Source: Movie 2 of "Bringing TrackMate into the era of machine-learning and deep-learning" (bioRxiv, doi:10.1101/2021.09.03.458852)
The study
The authors present a new version of TrackMate, a Fiji plugin for tracking objects in microscopy images. It adds machine-learning and deep-learning detectors that outline objects as well as locating them, and the authors try it on many kinds of image.

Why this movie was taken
It is a test case with unlabelled cells. Activated T cells (species not stated in the text available) were plated on ICAM-1 and recorded in brightfield; there is no fluorescent marker. Left: raw images. Right: the same field with cell outlines from a custom StarDist model run in TrackMate, plus local tracks. Outline colour gives the mean speed of that cell's whole track (blue slow, red fast), not its speed at that moment; track-line colour indicates track identity. Track lines are drawn in the first frame but not in the last, so they appear to show the path ahead. 21 frames; the clock runs 00:00 to 00:20 with no unit printed, probably hours:minutes. Scale bar 250 µm.

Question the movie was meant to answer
Can unlabelled T cells be detected and followed automatically in brightfield, and how does each cell move?

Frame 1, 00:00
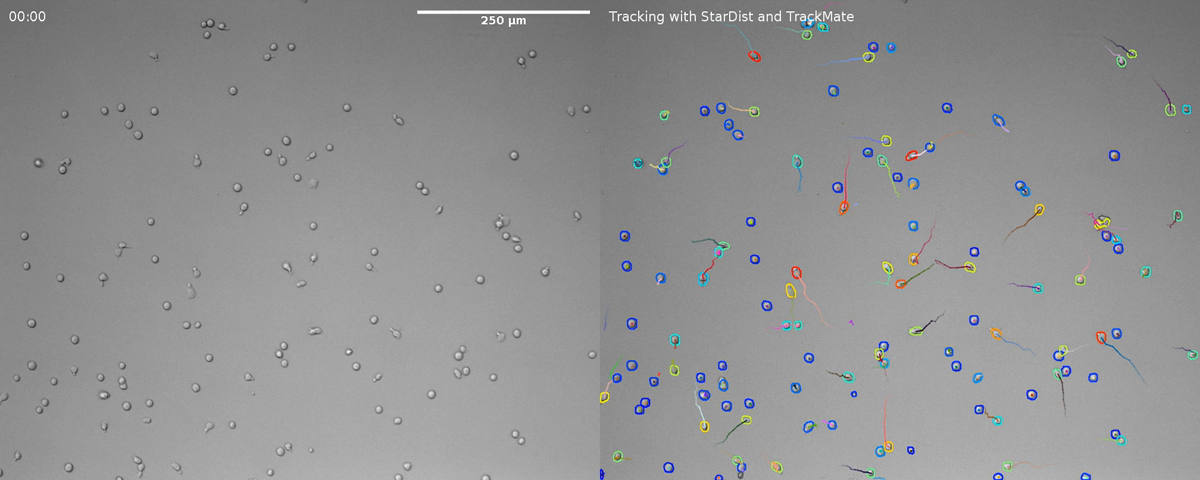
These are activated T cells on a surface coated with ICAM-1, the adhesion ligand that blood-vessel walls and antigen-presenting cells display to them. From other work, the T-cell integrin LFA-1 grips ICAM-1 and couples it to actin through adaptors such as talin (PMC5062559). Actin polymerisation pushes out a leading edge while myosin II contracts the rear, or uropod, so the cell crawls in an amoeboid way, making and releasing adhesions quickly. The experiment asks how each cell uses this machinery, with cell shape and refraction as the only contrast.

The population is already mixed. Many cells are compact and round, roughly 10-12 µm across, while others are elongated, some with a narrow end, as expected of polarised crawlers. The overlay, which draws on later frames, links shape to behaviour: whole-track speed is mostly low for round cells and higher for many elongated ones. Round cells are probably weakly attached or unpolarised, although dead cells would also sit still. The paths ahead of elongated cells point in many directions, which argues against a shared chemical gradient and against flow driving the crawlers. A few round cells, however, have straight paths that run parallel to one another, so a weak current could be carrying loosely attached cells. Some cells touch, but one frame cannot distinguish chance contact from adhesion or recent division.

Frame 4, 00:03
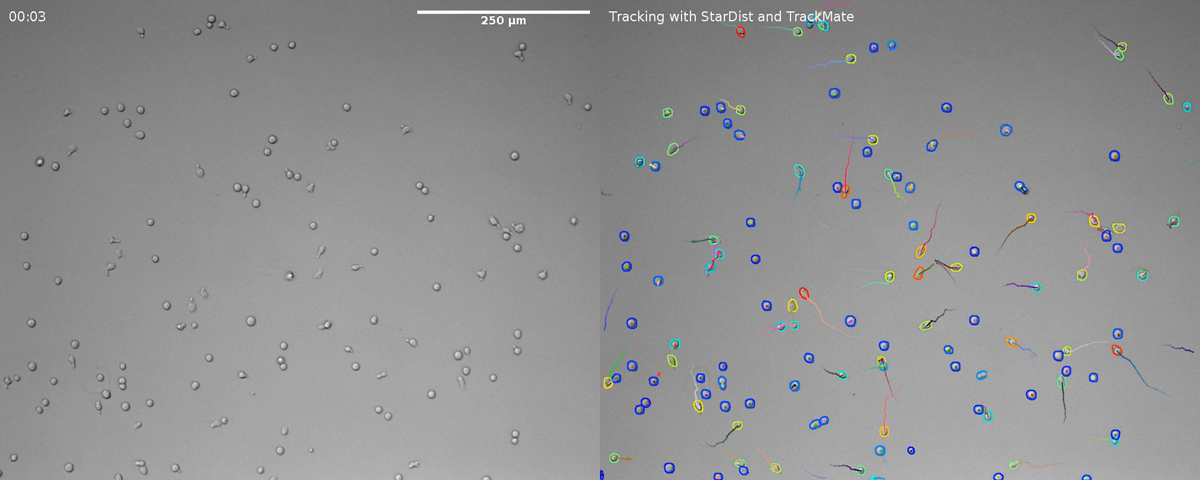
The polarised T cells are now visibly crawling in many directions while most round cells stay put, so the crawlers' movement comes from their own motor machinery. Most of the fastest advance 30-35 µm, or 10-12 µm per clock unit. If the clock counts minutes, that is near the top of the range for activated human T cells on ICAM-1, which average about 5 µm/min (PMC3428288). A similar mouse CD4 assay took an image every 30 s for 10 min (PMC7670479), which would also give 21 frames and would double these speeds. Outlines shorten and lengthen along the way, probably as front protrusion and rear retraction fall out of step.

At least three round cells also move, gliding the same way at 5-7 µm per unit with no front or tail. They are probably loosely held cells carried by a weak current.

One fast cell near the top centre reaches a stationary round neighbour, and the software then encloses both in one slow-track outline. That is contact, not proof of stable adhesion.

Two round cells also appear on previously empty substrate, one first as a large out-of-focus disc and then sharp in the same place. They have probably settled from suspension, so some round cells may be recent arrivals that have not yet engaged LFA-1 and polarised.

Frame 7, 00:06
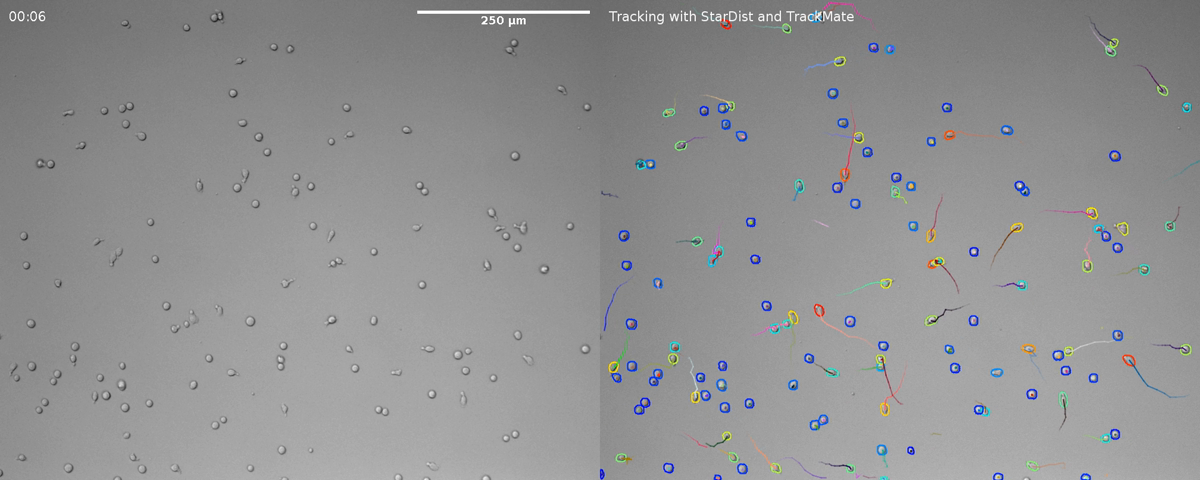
The crawling T cells meet neighbours and leave again, so most contacts here look like collisions rather than stable adhesions. The fast cell that had reached a round neighbour near the top centre is still against it at 00:04, is apart by 00:05 and ends about 30 µm away, while the neighbour stays put. Just below, two other crawlers pull clear of round cells. Activated T cells can bind one another through LFA-1 and ICAM-1, but here front protrusion and rear contraction probably overcome any such grip. Two crawlers approaching from opposite sides now touch near the centre; whether they pass or stick is not yet visible.

The fastest cells again cover about 30 µm, so motility is sustained. Shape is not fixed, though: beside these contacts, a cell that had been spread and ruffled draws in and becomes round by 00:05, so some round cells are spread cells that have retracted.

One more cell settles from suspension: a blurred, out-of-focus cell at 00:05 is replaced at 00:06 by a sharp, compact one about 22 µm to the side. If they are the same cell, it was carried sideways as it landed, in the direction the gliding round cells take. Most older round cells still have not moved, so time on ICAM-1 alone may not be enough to polarise them.

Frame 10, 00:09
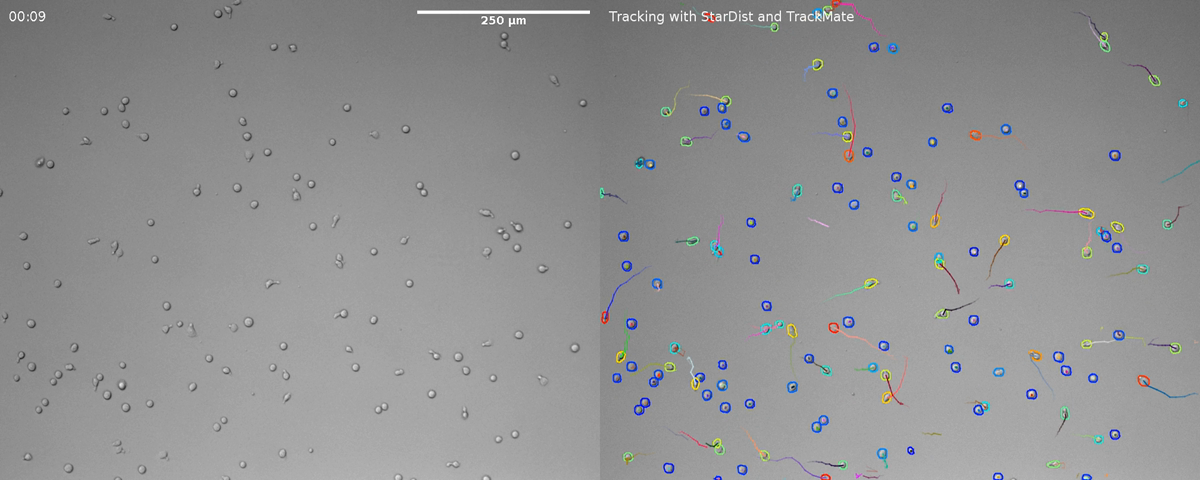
Contacts between the T cells now differ in how long they last. The two crawlers that met near the centre stay touching and rearrange, one ending directly above the other, so this pair outlasts the earlier brief collisions. LFA-1 on one cell may be gripping ICAM-1 on the other, or opposing fronts may simply be stalling. The tracker briefly outlines only one of them and then starts a slow track, so which cell went where is uncertain. Below them, another crawler parts from a round neighbour within about two clock units. That neighbour then slides sideways at about 4 µm per unit without changing shape, the same way as the other gliding round cells, so it is probably only loosely held by ICAM-1.

Crawling continues at 33-36 µm per interval in the fastest cells. One, left of centre, curves from downward toward a round cell and becomes more compact, covering about 14 µm in the first step and less by the last. That fits a front being rebuilt in a new direction, although actin is not visible. A fast cell also enters from the left edge. Most round cells remain unpolarised.

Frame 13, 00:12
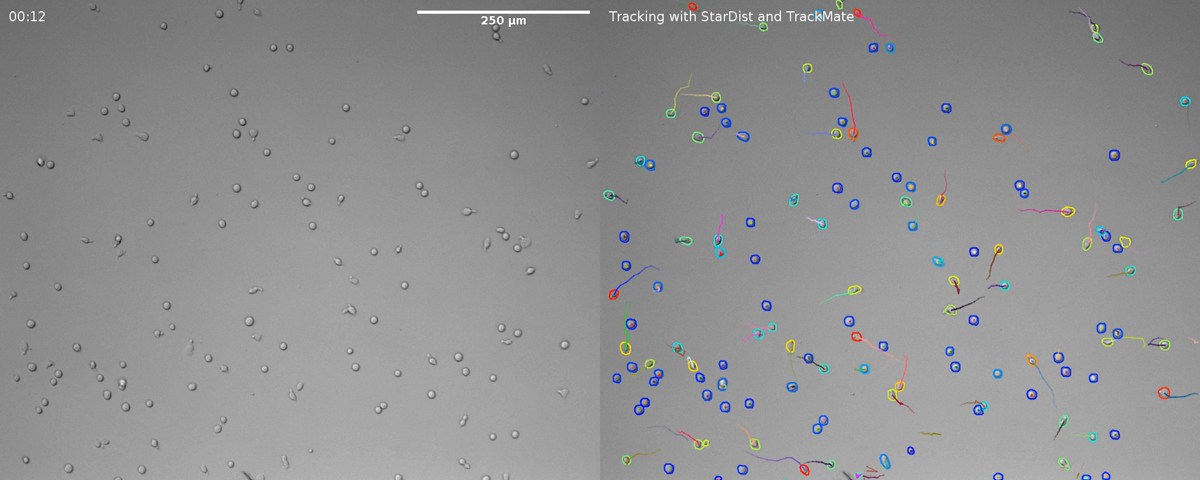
The long-lasting contact between the two central T cells now breaks, so it was a temporary hold-up rather than a stable conjugate. They are pulling apart by 00:10, clearly separate by 00:11 at about 25 µm centre to centre, and about 35 µm apart by 00:12. The cell leaving covers some 32 µm while its partner shifts only a few micrometres. Probably one cell regained traction on ICAM-1 first, as its front protruded and myosin detached its rear.

Polarity now switches both ways. Near the lower edge, a cell that had been round and still since the start puts out a protrusion at 00:10 and elongates by 00:11. Elsewhere a crawler has become round by 00:10 and stays where it stopped. A round shape therefore need not mean a dead or permanently inactive cell.

The crawler left of centre that had curved and compacted keeps its new heading at about 11-13 µm per clock unit, passing beneath the round cell without visibly shifting it.

A cell absent at 00:10 appears on bare substrate near the centre at 00:11 and is displaced about 9 µm one unit later. It has probably just settled; it stays compact and moves the same way as the gliding round cells, so drift is likelier than crawling.

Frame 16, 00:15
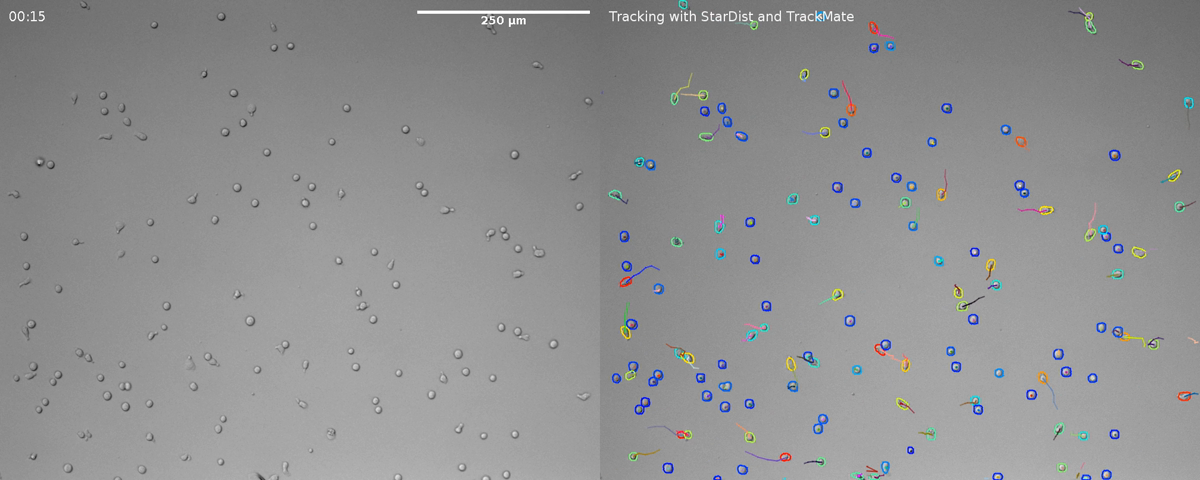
The polarised T cells keep crawling through their neighbours while most round cells stay anchored or idle, so motility is still limited by each cell's own polarity rather than by crowding. One fast crawler above the centre skirts beneath a round cell and leaves at 10-14 µm per clock unit, without visible braking or displacing its neighbour. Its front probably keeps finding fresh ICAM-1 while adhesion between the cells stays weak. Polarity can also collapse: near the lower edge, an elongated crawler pulls in, is round by 00:14 and stops, with no neighbour touching it.

Approach can look different: two other central crawlers converge from about 42 to 21 µm apart, and both fall from roughly 8 to 4 µm per unit, ending almost touching. Their fronts may be stalling through fine contacts not resolved here, or the slowing may be coincidence. One drawn path turns back, so a reversal may follow.

Speed also varies without contact. A crawler to the right of centre rises from about 7 to 12 µm per unit as it elongates with a trailing tail, consistent with stronger front protrusion and a rear that lags before releasing.

Another cell lands from suspension at 00:13, so recruitment to the surface continues.

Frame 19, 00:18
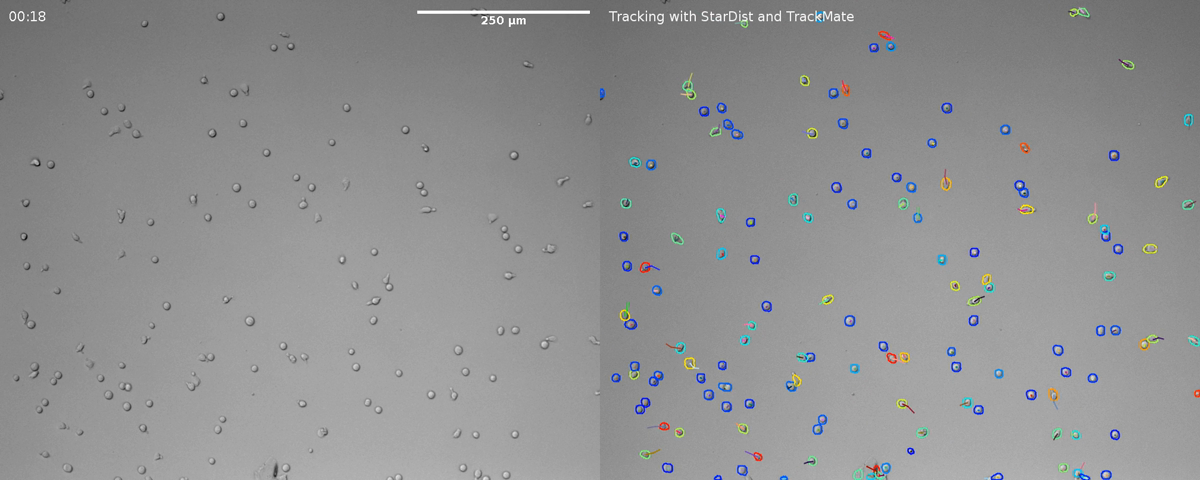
Round T cells can still wake up: a cell above the centre that had been round and still throughout puts out a front between 00:16 and 00:17 and crawls off, and another, at the right edge, elongates and leaves by 00:16. The long-idle population therefore includes living cells able to polarise. In the reverse direction, the lower-edge cell that had become elongated earlier is round again by 00:16.

The central pair that slowed as they closed in did not form a stable bond. They go from about 21 to 36 µm apart, but only one cell turns back, at about 3-5 µm per unit; its partner keeps its heading. Near-contact may have collapsed one front, but spontaneous turning would look the same. Above, another crawler closes from about 30 to 12 µm on a round neighbour and touches it, and at upper left a crawler passes close to a gliding round cell.

Toward the right edge, a fast cell leaves a round cell at 10-15 µm per clock unit and meets a second round cell, which is gliding the other way, at 00:17. The tracks say both then turned back, but shape shows otherwise: the elongated cell continues past and the round one keeps gliding, so the tracker swapped their identities.

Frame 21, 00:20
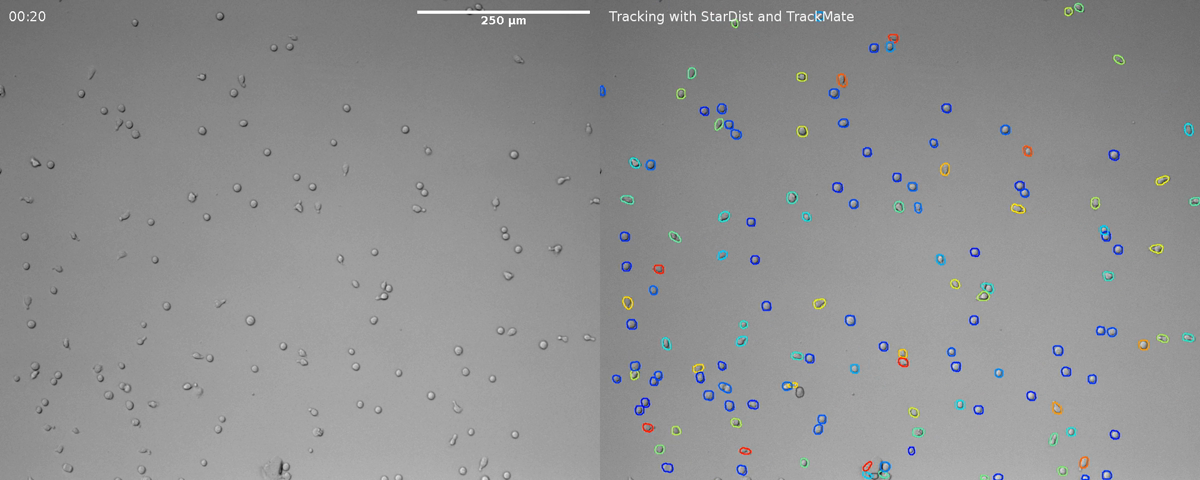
The T cells keep crawling to the end of the recording, several at 10-12 µm per clock unit, and they still trade contacts rather than gathering into lasting clumps. At upper left, the crawler and the gliding round cell go from about 12 to 33 µm apart, each keeping its heading, so they simply passed one another. The round cell that polarised above the centre is still crawling away.

In the centre, the crawler that had kept its heading after the near-contact reaches the two cells already touching above it, while the one that had turned back slows to about 2 µm per unit. So the reversal did not restore fast crawling, and whether the new trio sticks is unknown. Below centre, a fast crawler slides beneath its neighbour.

At lower left, an elongated crawler moves past a round cell, but its track stays on a small knob between them. The crawler already trailed this knob before the two separated, so it is probably the uropod rather than a tether drawn out by contact; the departing body gets a new outline. Tracking thus falters at contacts, which can distort speeds.

Most round cells never left their places, consistent with polarity on ICAM-1, rather than crowding, limiting motility; viability of these idle cells remains untested.

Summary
Activated T cells probably crawl here by using LFA-1 to grip ICAM-1 while actin pushes the front and myosin II pulls in the rear. That machinery is known from other work; this unlabelled movie shows only shape and movement. Three behaviours coexist. Elongated cells crawl in many directions, the fastest at about 10-12 µm per clock unit. Most round cells (over 40) stay in place through 00:20. About eight round cells glide steadily at 4-7 µm per unit, all in much the same direction, probably loosely held and carried by a weak current. Several cells settle from suspension (by 00:03, 00:06, 00:11 and 00:13). Cells also change state: a round cell polarises at 00:10-00:11 and others by 00:16-00:17, while crawlers round up by 00:10 and 00:14. Crawlers pass or leave neighbours at 00:06, 00:12 and 00:15. One central pair stays in contact from 00:06 to about 00:10, then separates. Another pair slows as it closes in by 00:15; one cell turns back and the other goes on. Most followed contacts end, but a central trio is still touching at 00:20. Polarity, more than crowding, appears to separate crawlers from the rest.

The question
Partly. Most cells are outlined in the frames shown, from shape and refraction alone, including both round and elongated ones. Between contacts the tracks look believable: most round cells stay put, crawlers follow fairly straight paths with occasional curves (00:09-00:12), and one turns back (00:15-00:18). Following is less reliable when cells touch: two cells share one outline at 00:03, one cell is missed at 00:07-00:08, identities swap at 00:17, and a track stays behind on a small knob at 00:20. The tracks also do not separate crawling from gliding; shape is needed for that. Accuracy cannot be judged without manual tracks. Outline colour gives only whole-track mean speed, and true speeds depend on the unprinted clock unit. A similar mouse CD4 assay was imaged every 30 s for 10 min (PMC7670479), which matches 21 frames and would double speeds worked out in minutes.

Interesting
First, most round cells present from the start never polarise, yet a few do after 9-16 clock units, and some crawlers stop and round up. In other work only about a fifth of activated human T cells migrated on ICAM-1 (PMC3428288). Some idle cells are therefore alive and waiting; others may be dead, less activated or poor at engaging LFA-1. A longer recording with a viability dye, active-LFA-1 staining and manganese, which activates integrins, would help separate these.

Second, the gliding round cells share a direction, and one settling cell seems to shift the same way as it lands. A weak current is likely, but slow crawling by round cells is not excluded. Tracer beads and LFA-1 blockade would test it.

Third, contacts vary: brief collisions, one hold of about four clock units, and one turn after near-contact. This could reflect LFA-1–ICAM-1 grip between cells or stalled fronts. Confidence is low to moderate. Blocking LFA-1 would also impair crawling, so mixing in ICAM-1-deficient cells and imaging labelled actin would be better. The dense object at the lower edge from 00:12 is an irregular, dark-edged flake, probably debris, and not a clear cell cluster.

